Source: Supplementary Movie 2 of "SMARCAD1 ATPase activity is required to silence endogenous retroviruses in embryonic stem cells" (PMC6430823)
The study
The authors lower the level of SMARCAD1, an ATP-dependent chromatin remodeling protein, in cultured mouse embryonic stem cells using small hairpin RNAs, and test what the protein does in these cells and on their chromatin, especially at endogenous retroviruses.

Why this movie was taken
It is part of the basic description of the knockdown cells. E14 mouse embryonic stem cells stably expressing a hairpin RNA against the 3'UTR of Smarcad1 were filmed after seeding; a companion movie (Supplementary Movie 1, not shown here) follows cells that express SMARCAD1. Single panel, greyscale images from an IncuCyte ZOOM live imager; no fluorescent marker is shown. About one frame every 3 h, 27 frames; the printed clock runs from 0d 0h 0m to 3d 3h 32m. Scale bar 400 µm; field 1.75 x 1.29 mm.

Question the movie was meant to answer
How do stem cells lacking SMARCAD1 grow over about three days after seeding, what shapes do the cells and their colonies take, and is there visible cell death?

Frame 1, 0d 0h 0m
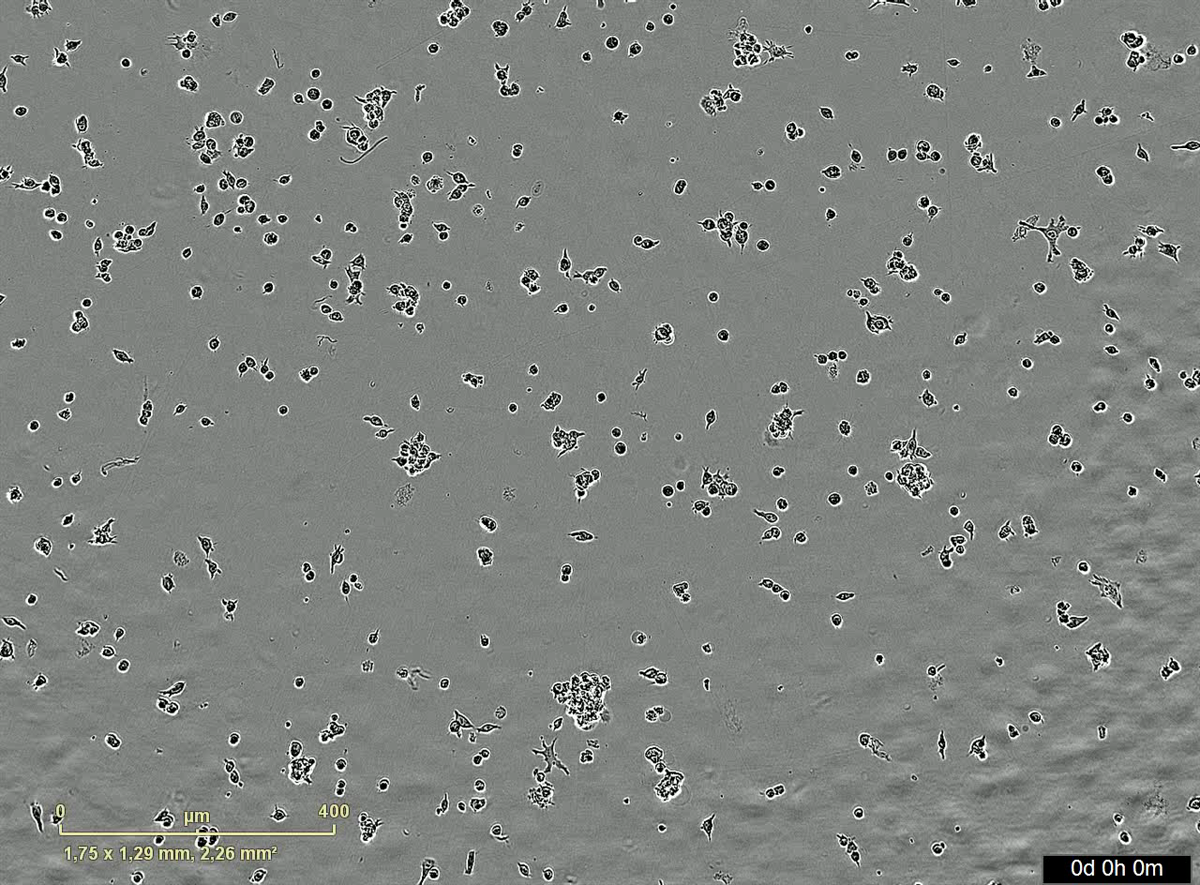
These are E14 mouse embryonic stem cells, pluripotent cells that divide quickly, typically every 12 to 15 h in other cultures. After seeding they normally grip the substrate through integrins, bind one another through E-cadherin, and multiply into tight colonies, while LIF and the Oct4/Sox2/Nanog network usually hold off differentiation. Here a stably expressed hairpin lowers SMARCAD1, an ATPase that remodels nucleosomes and, in other work, helps maintain silent heterochromatin marked by H3K9 methylation, including at endogenous retroviruses. The chromatin itself is invisible in this label-free movie; it can only report the consequences for adhesion, shape, growth and survival.

The culture is now at the attachment stage. Many cells are still single or paired and round, with bright phase rims that fit weak spreading, while others have flattened slightly and put out short, pointed protrusions, so adhesion has begun. Small clusters, from a few cells to a couple of dozen, probably include clumps that survived dissociation as well as cells that met after plating. They have ragged, spiky edges and distinguishable cells, so they are not yet compact colonies. A few faint granular remnants are probably dead cells or debris, a plausible cost of dissociation; one frame cannot tie them to SMARCAD1 loss. Most of the substrate is free, leaving ample room for growth.

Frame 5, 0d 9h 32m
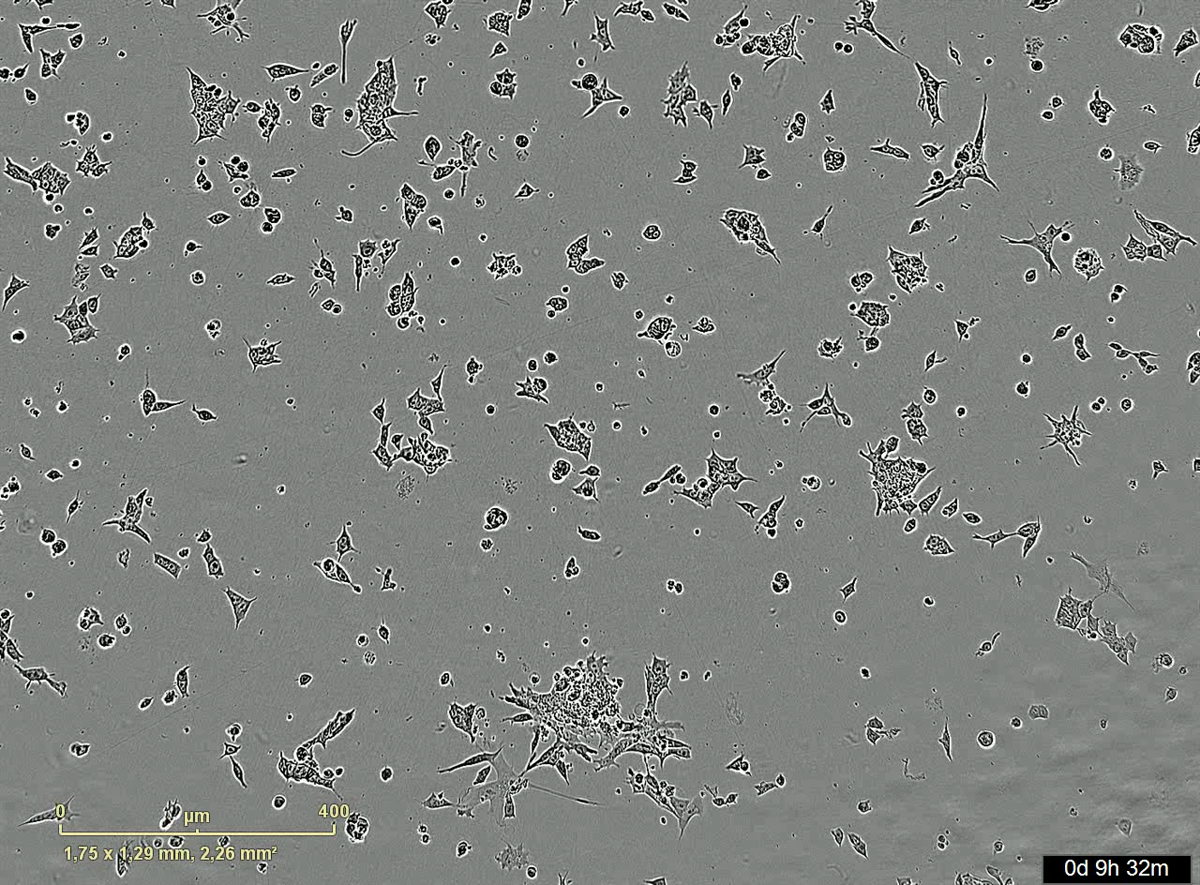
The cells have moved from attaching to spreading and gathering. Flattening was already evident by about 3.5 h, and many formerly round cells are now spindle-shaped or angular with pointed processes, as expected when integrin adhesions let actin push the edge outward. Neighbouring cells and small clumps have joined into larger groups, so fewer cells stand alone. The largest clump has opened from roughly 90 µm to nearly 300 µm across, sending elongated cells outward. The cells' total footprint has almost doubled, from about 6 to 11% of the field. In under 10 h, less than one typical cycle, division alone could not do this; spreading and recruitment of neighbours probably dominate.

Most groups stay flat and jagged, though a few small ones are compact with smooth rims. Pointed shape is not peculiar to the knockdown: in the control movie at this clock time, cells are spindle-shaped or angular too. Control cells are mostly single or in small groups, however, and their footprint has risen by only about a quarter. The knockdown culture therefore spreads and gathers faster in these single fields, although it also started with more clumps. Small particles have become more numerous between cells, perhaps fragments of dying cells, but there is no mass death.

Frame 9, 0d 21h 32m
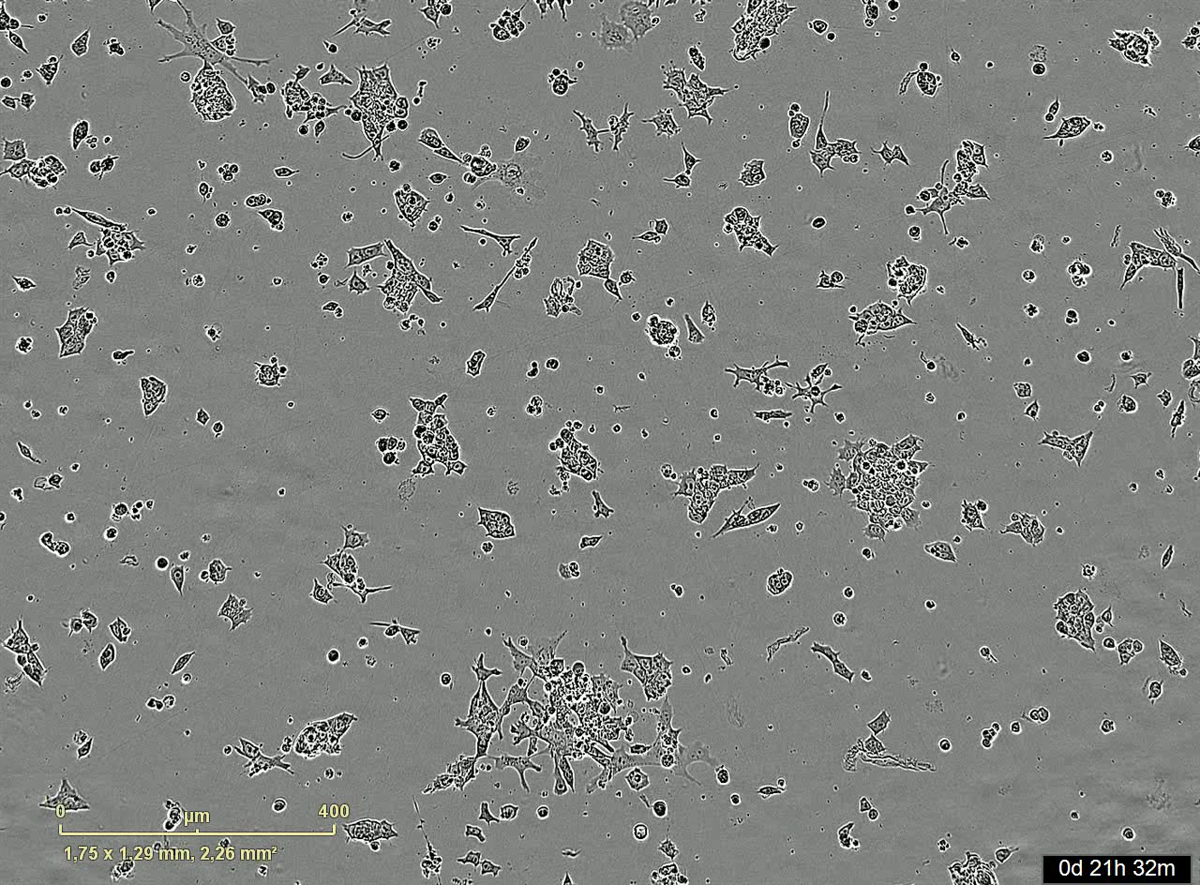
The culture has shifted from spreading to slow, restless colony building. The right-of-centre colony has grown from about 100 to 140 µm across with a lobed rim, whereas the largest group has barely widened since 9.5 h, which supports the view that its early expansion was mainly spreading. Twelve hours could allow roughly one doubling, yet occupied area seems to rise only modestly. Piling up, slow cycling or cell loss could each explain that.

Neighbouring groups keep merging and changing outline between frames, and ragged strings of cells draw into denser clumps, probably through actomyosin contraction and cadherin contacts. Single spindle cells still crawl alone, so gathering is incomplete. A few cells have become very broad and thin with a visible nucleus, possibly differentiating, though no marker tests this.

Some round cells stay round and almost stationary for all 12 h, too long for mitosis, so they are probably arrested or dead. Small debris persists, without a wave of death.

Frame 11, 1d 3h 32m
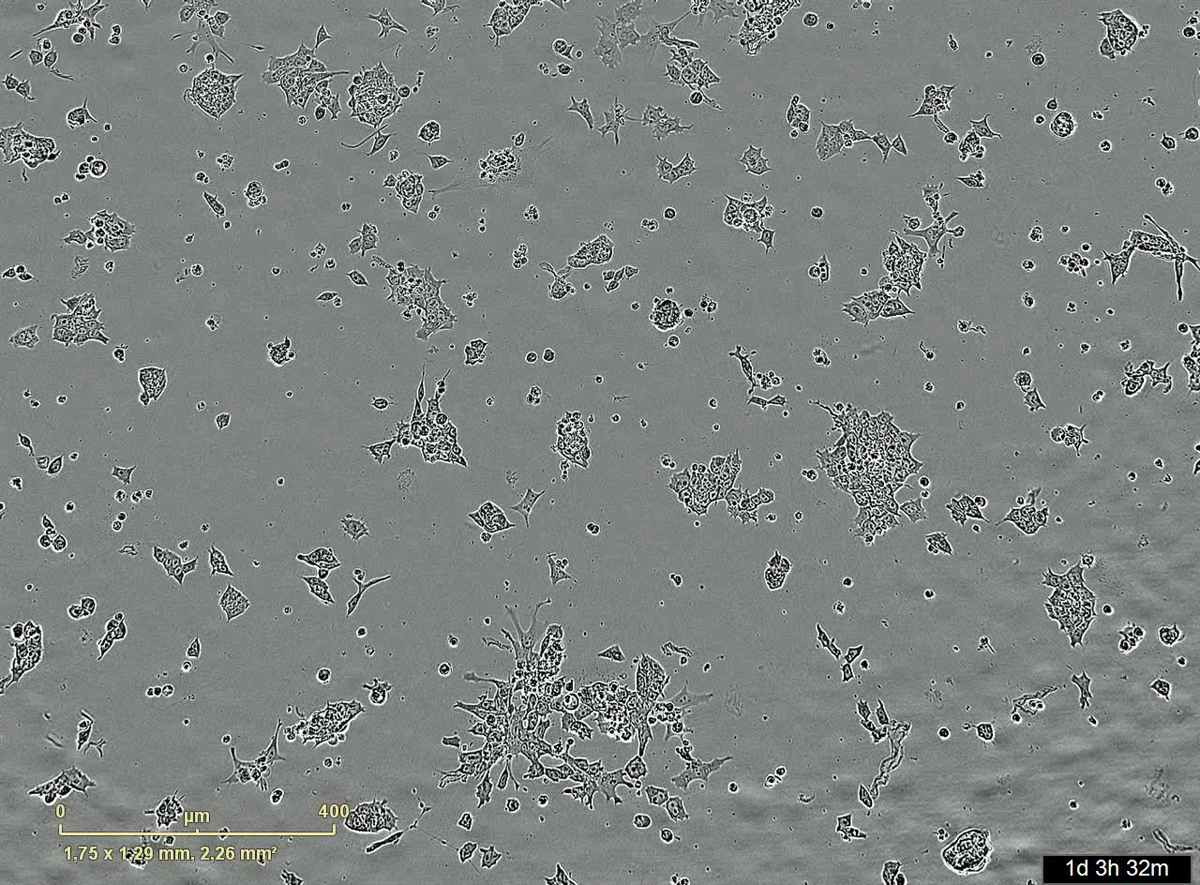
One large colony is enlarging clearly, through recruitment and probably division, although the culture as a whole has gained little ground: its footprint rose only from about 13 to 14% of the field in 6 h. The right-of-centre colony has lengthened from about 150 to 200 µm while staying a flat sheet of distinguishable cells. Star-shaped cells just beyond its edge probably joined it, but it also seems to hold more cells than these few could supply. Beside it, two spindle cells shortened and became a rounder cluster attached to the neighbouring group, showing that elongated shape is reversible and need not mean differentiation.

Cohesion is uneven. Several ragged clusters have rounded into tighter colonies, probably as cadherin contacts and cortical tension pull their rims inward. The largest group has instead opened a cell-free gap and spread into strands and lobes at nearly constant overall width, so remodelling outweighs net expansion there. Rounded, granular cells in its core could be dying, dividing or piled up. Isolated round cells persist without a broad increase in death.

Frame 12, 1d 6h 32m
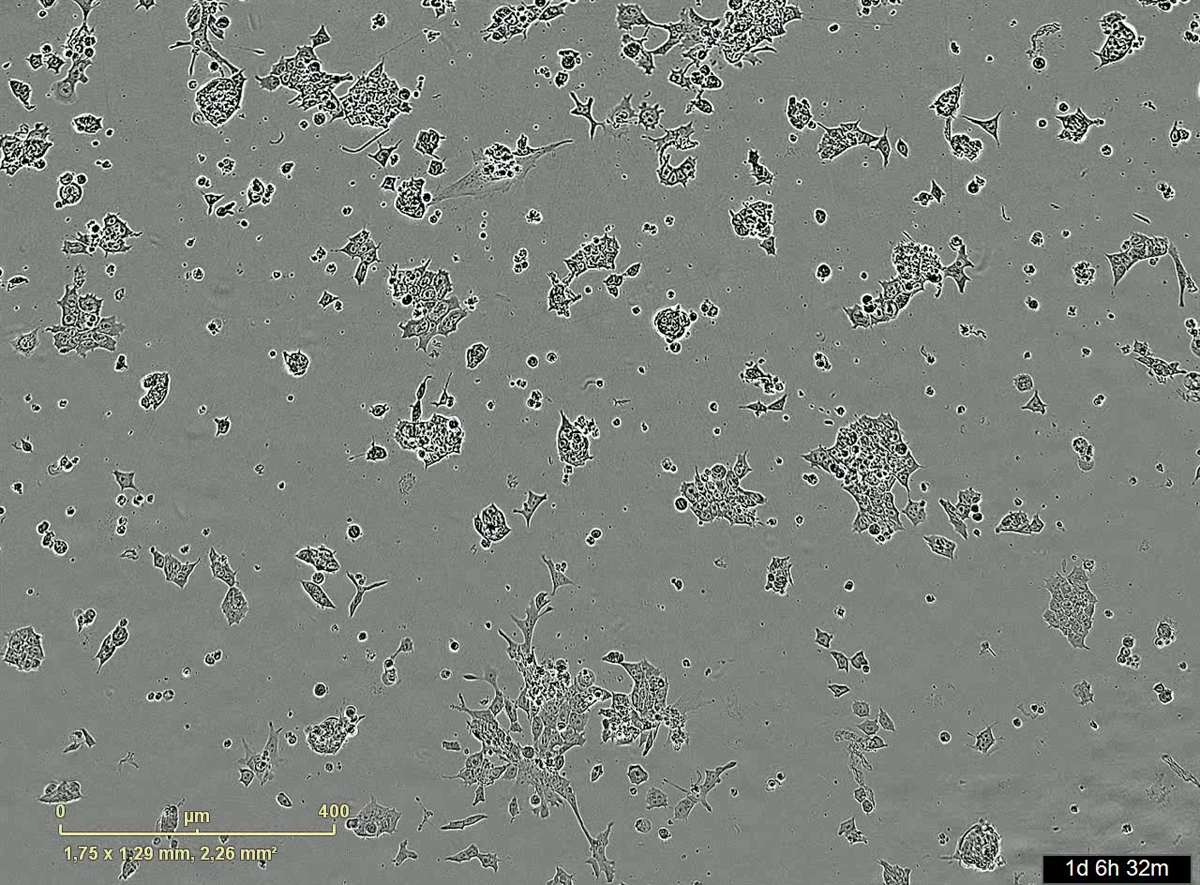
The colonies mainly rearranged during these three hours, while their combined footprint crept up by less than a tenth. The right-of-centre colony stayed close to 200 µm long, so its earlier enlargement did not continue steadily. The largest group drew some of its left-hand strands inward, its right lobe became more compact, and a long strand now stretches from its lower edge toward an outlying cell. This simultaneous pulling in and reaching out probably reflects actomyosin contraction competing with protrusion.

Elsewhere, two neighbouring clusters at mid-field made contact, while the spiky colony below and left of them consolidated into a rounder sheet. The flat group above that colony now shows broad polygonal cells with distinct nuclei.

A very thin, fibrous cell beneath a granular cluster became easier to see, spanning about 200 µm and reaching the next colony; sharper contrast across that part of the field explains some of this. It could be a differentiated cell or a feeder-like contaminant; no marker decides.

Granular round cells beside one tightened colony may be dying and extruded, but most isolated round cells simply persist, without a wave of death.

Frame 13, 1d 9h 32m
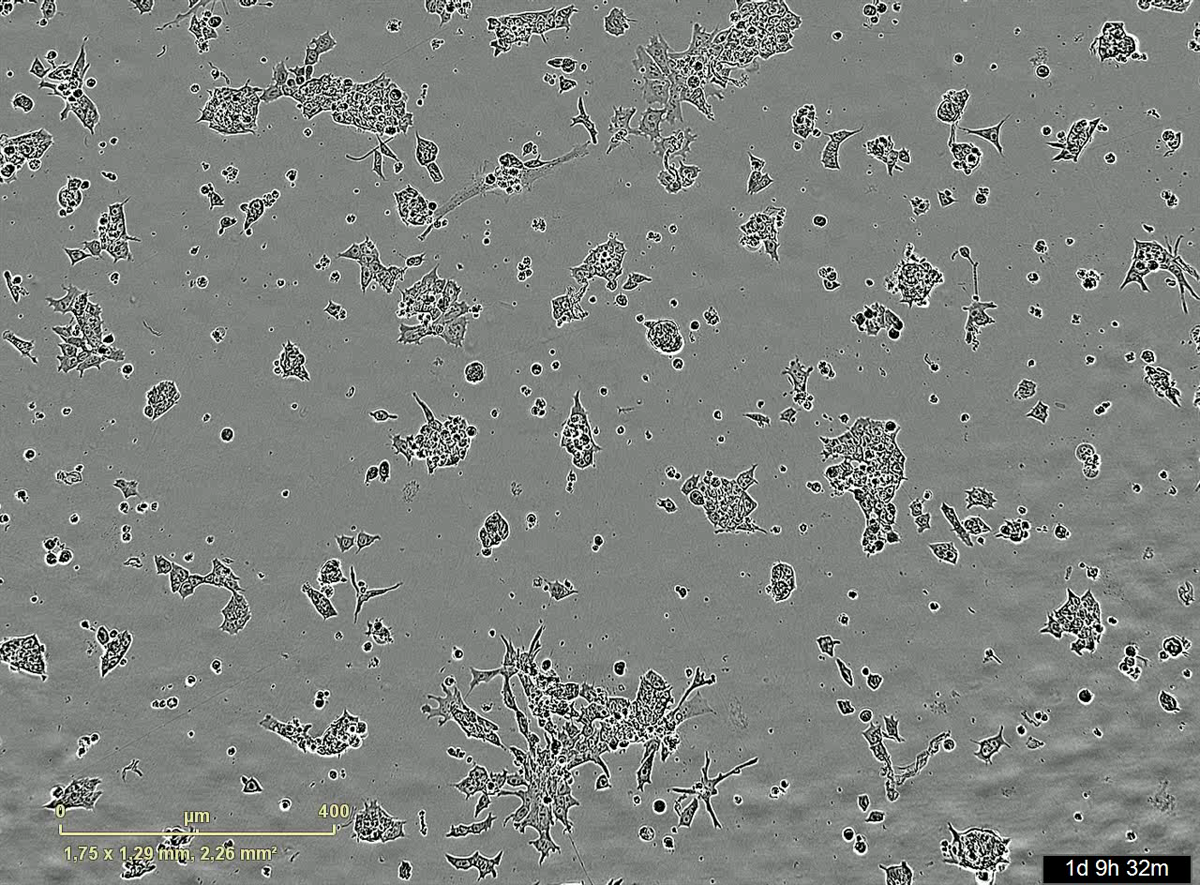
The colonies are still exchanging partners, with fusion and splitting under way together. Near the upper left, neighbouring colonies joined into one band about 300 µm long, and the right lobe of the largest group formed a broader bridge to its core. In the same three hours, the elongated cluster to the right of mid-field separated into two, and its star-shaped neighbour stretched out alone on a long process. Cell–cell contacts therefore form readily but often fail to hold, probably because traction on the substrate rivals cadherin adhesion.

Contraction is also marked. The right-of-centre colony narrowed from about 165 to 125 µm while its lower end stretched slightly. The pale polygonal sheet below it shortened from about 120 to 90 µm. Its cells also look more refractile, but so do flat cells all around it, so focus probably contributed to that and pale, thin appearance alone is a poor sign of differentiation. The fibrous cell likewise narrowed into a spindle. Occupied area therefore tracks division poorly here, and no wave of death is visible.

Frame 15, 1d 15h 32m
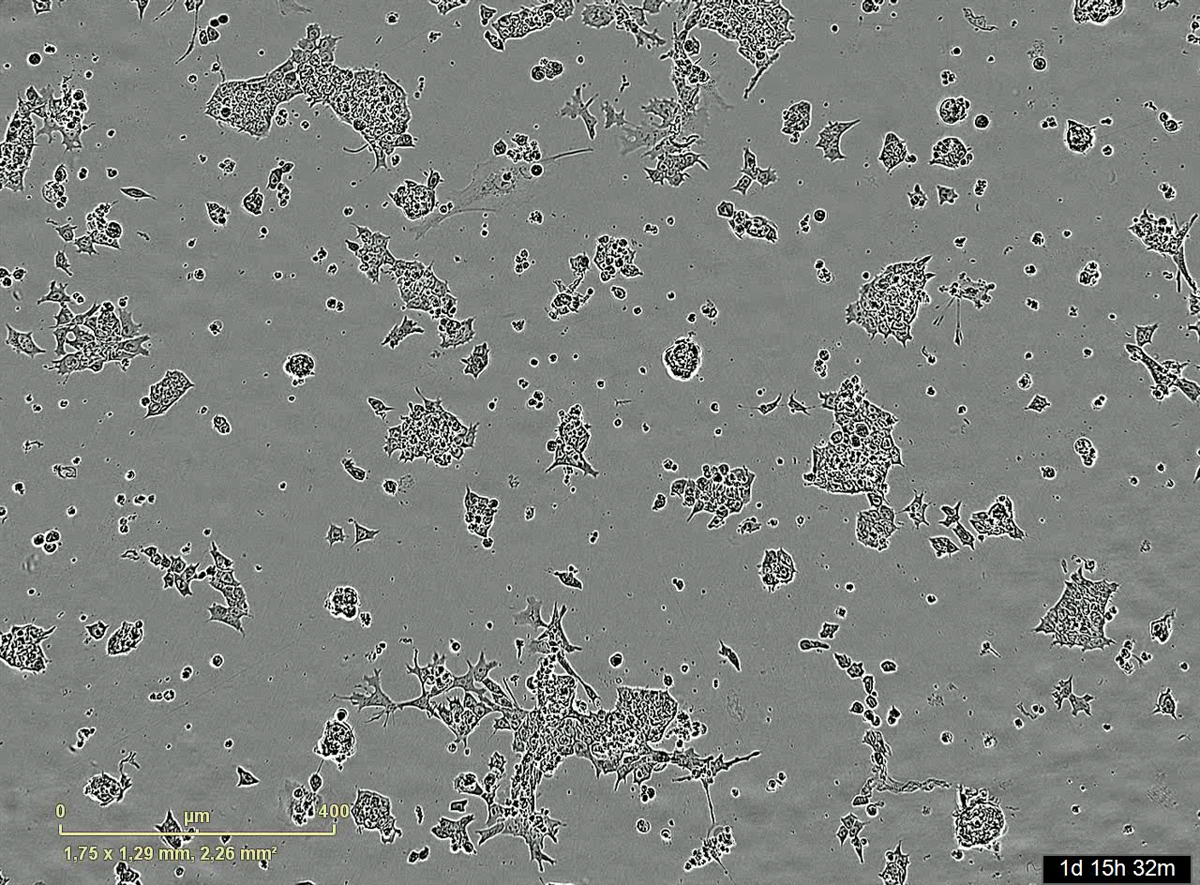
The balance has tipped toward fusion and growth: several colonies now hold their contacts and fill in. The upper-left band has kept its junction, thickened it and packed it with small cells. The largest group has closed much of its internal gap into a continuous sheet and linked up with star-shaped cells on both flanks. Near the right edge, a spiky colony widened from about 90 to 120 µm with few obvious recruits, so division probably contributed; the similar gain in the colony above it followed absorption of a neighbouring cluster.

The right-of-centre colony re-spread to about 150 µm, undoing its contraction, while its lower end rounded into a lobe held by a narrow neck. My earlier view that contacts often fail therefore fits small clusters better than large ones. A few clusters became tight, smooth-rimmed balls, probably domed, whereas the fibrous cell flattened again into a thin sheet.

Scattered round cells persist, without a wave of death.

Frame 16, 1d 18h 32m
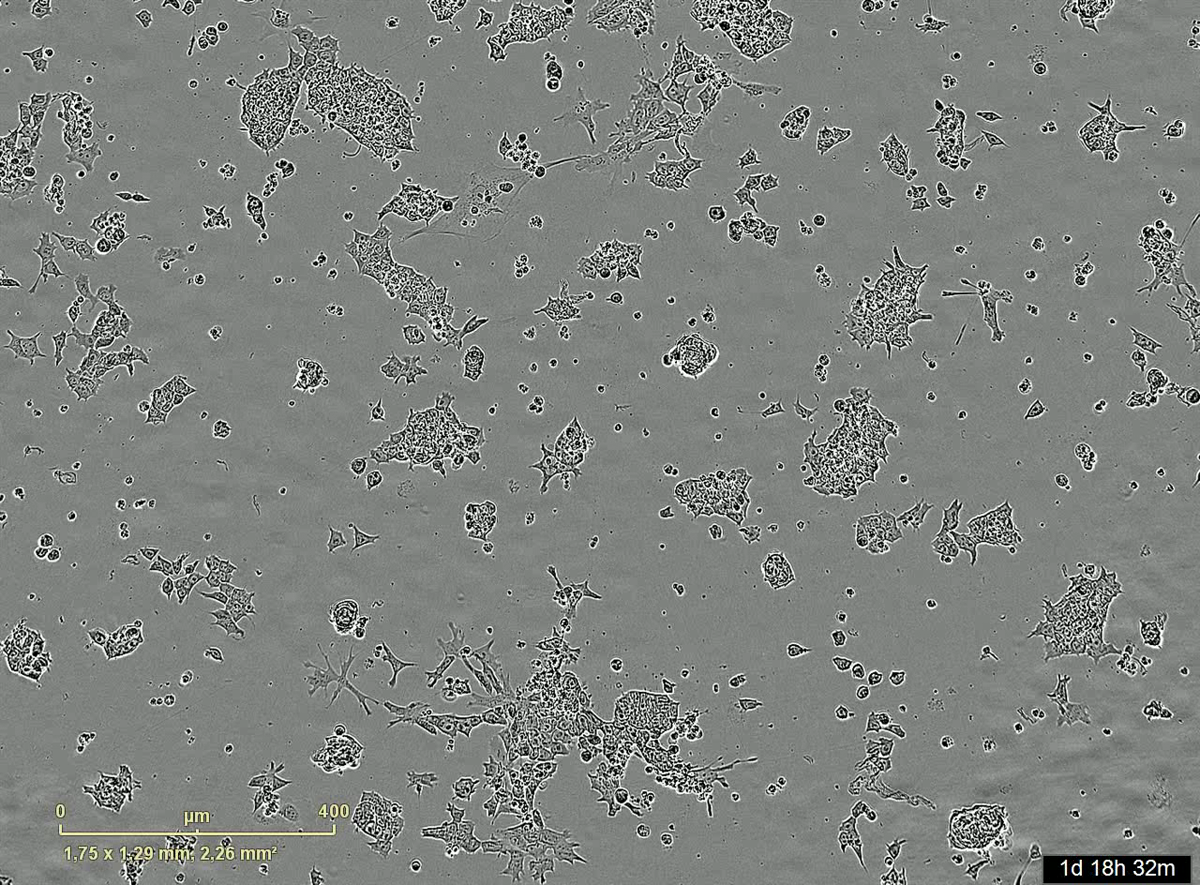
The colonies have swung back toward splitting, while the largest group's core becomes more epithelial-like. That group lost part of its left-hand lattice: one star-shaped cell is now isolated, thin and long-branched, probably after traction from its processes overcame weak cadherin contacts. Meanwhile the group's lower core shows broad polygonal cells with visible nuclei, and its right lobe rounded into a compact, sharply bounded sheet; part of the flat look comes from softer contrast across the whole field. The right-of-centre colony also released its necked lower lobe, so my suggestion that large colonies hold their contacts was too general.

Contraction and spreading remain local and reversible. The upper-left band shortened from about 300 to 260 µm and a cleft now marks its two rounded lobes, yet they stay joined. Near the upper right, one tight ball opened into a star-shaped cluster and two others merged into an irregular one, so compact form is not a settled state.

Refractile, granular cells along the largest group's edges could be dying or piled up; no wave of death is visible.

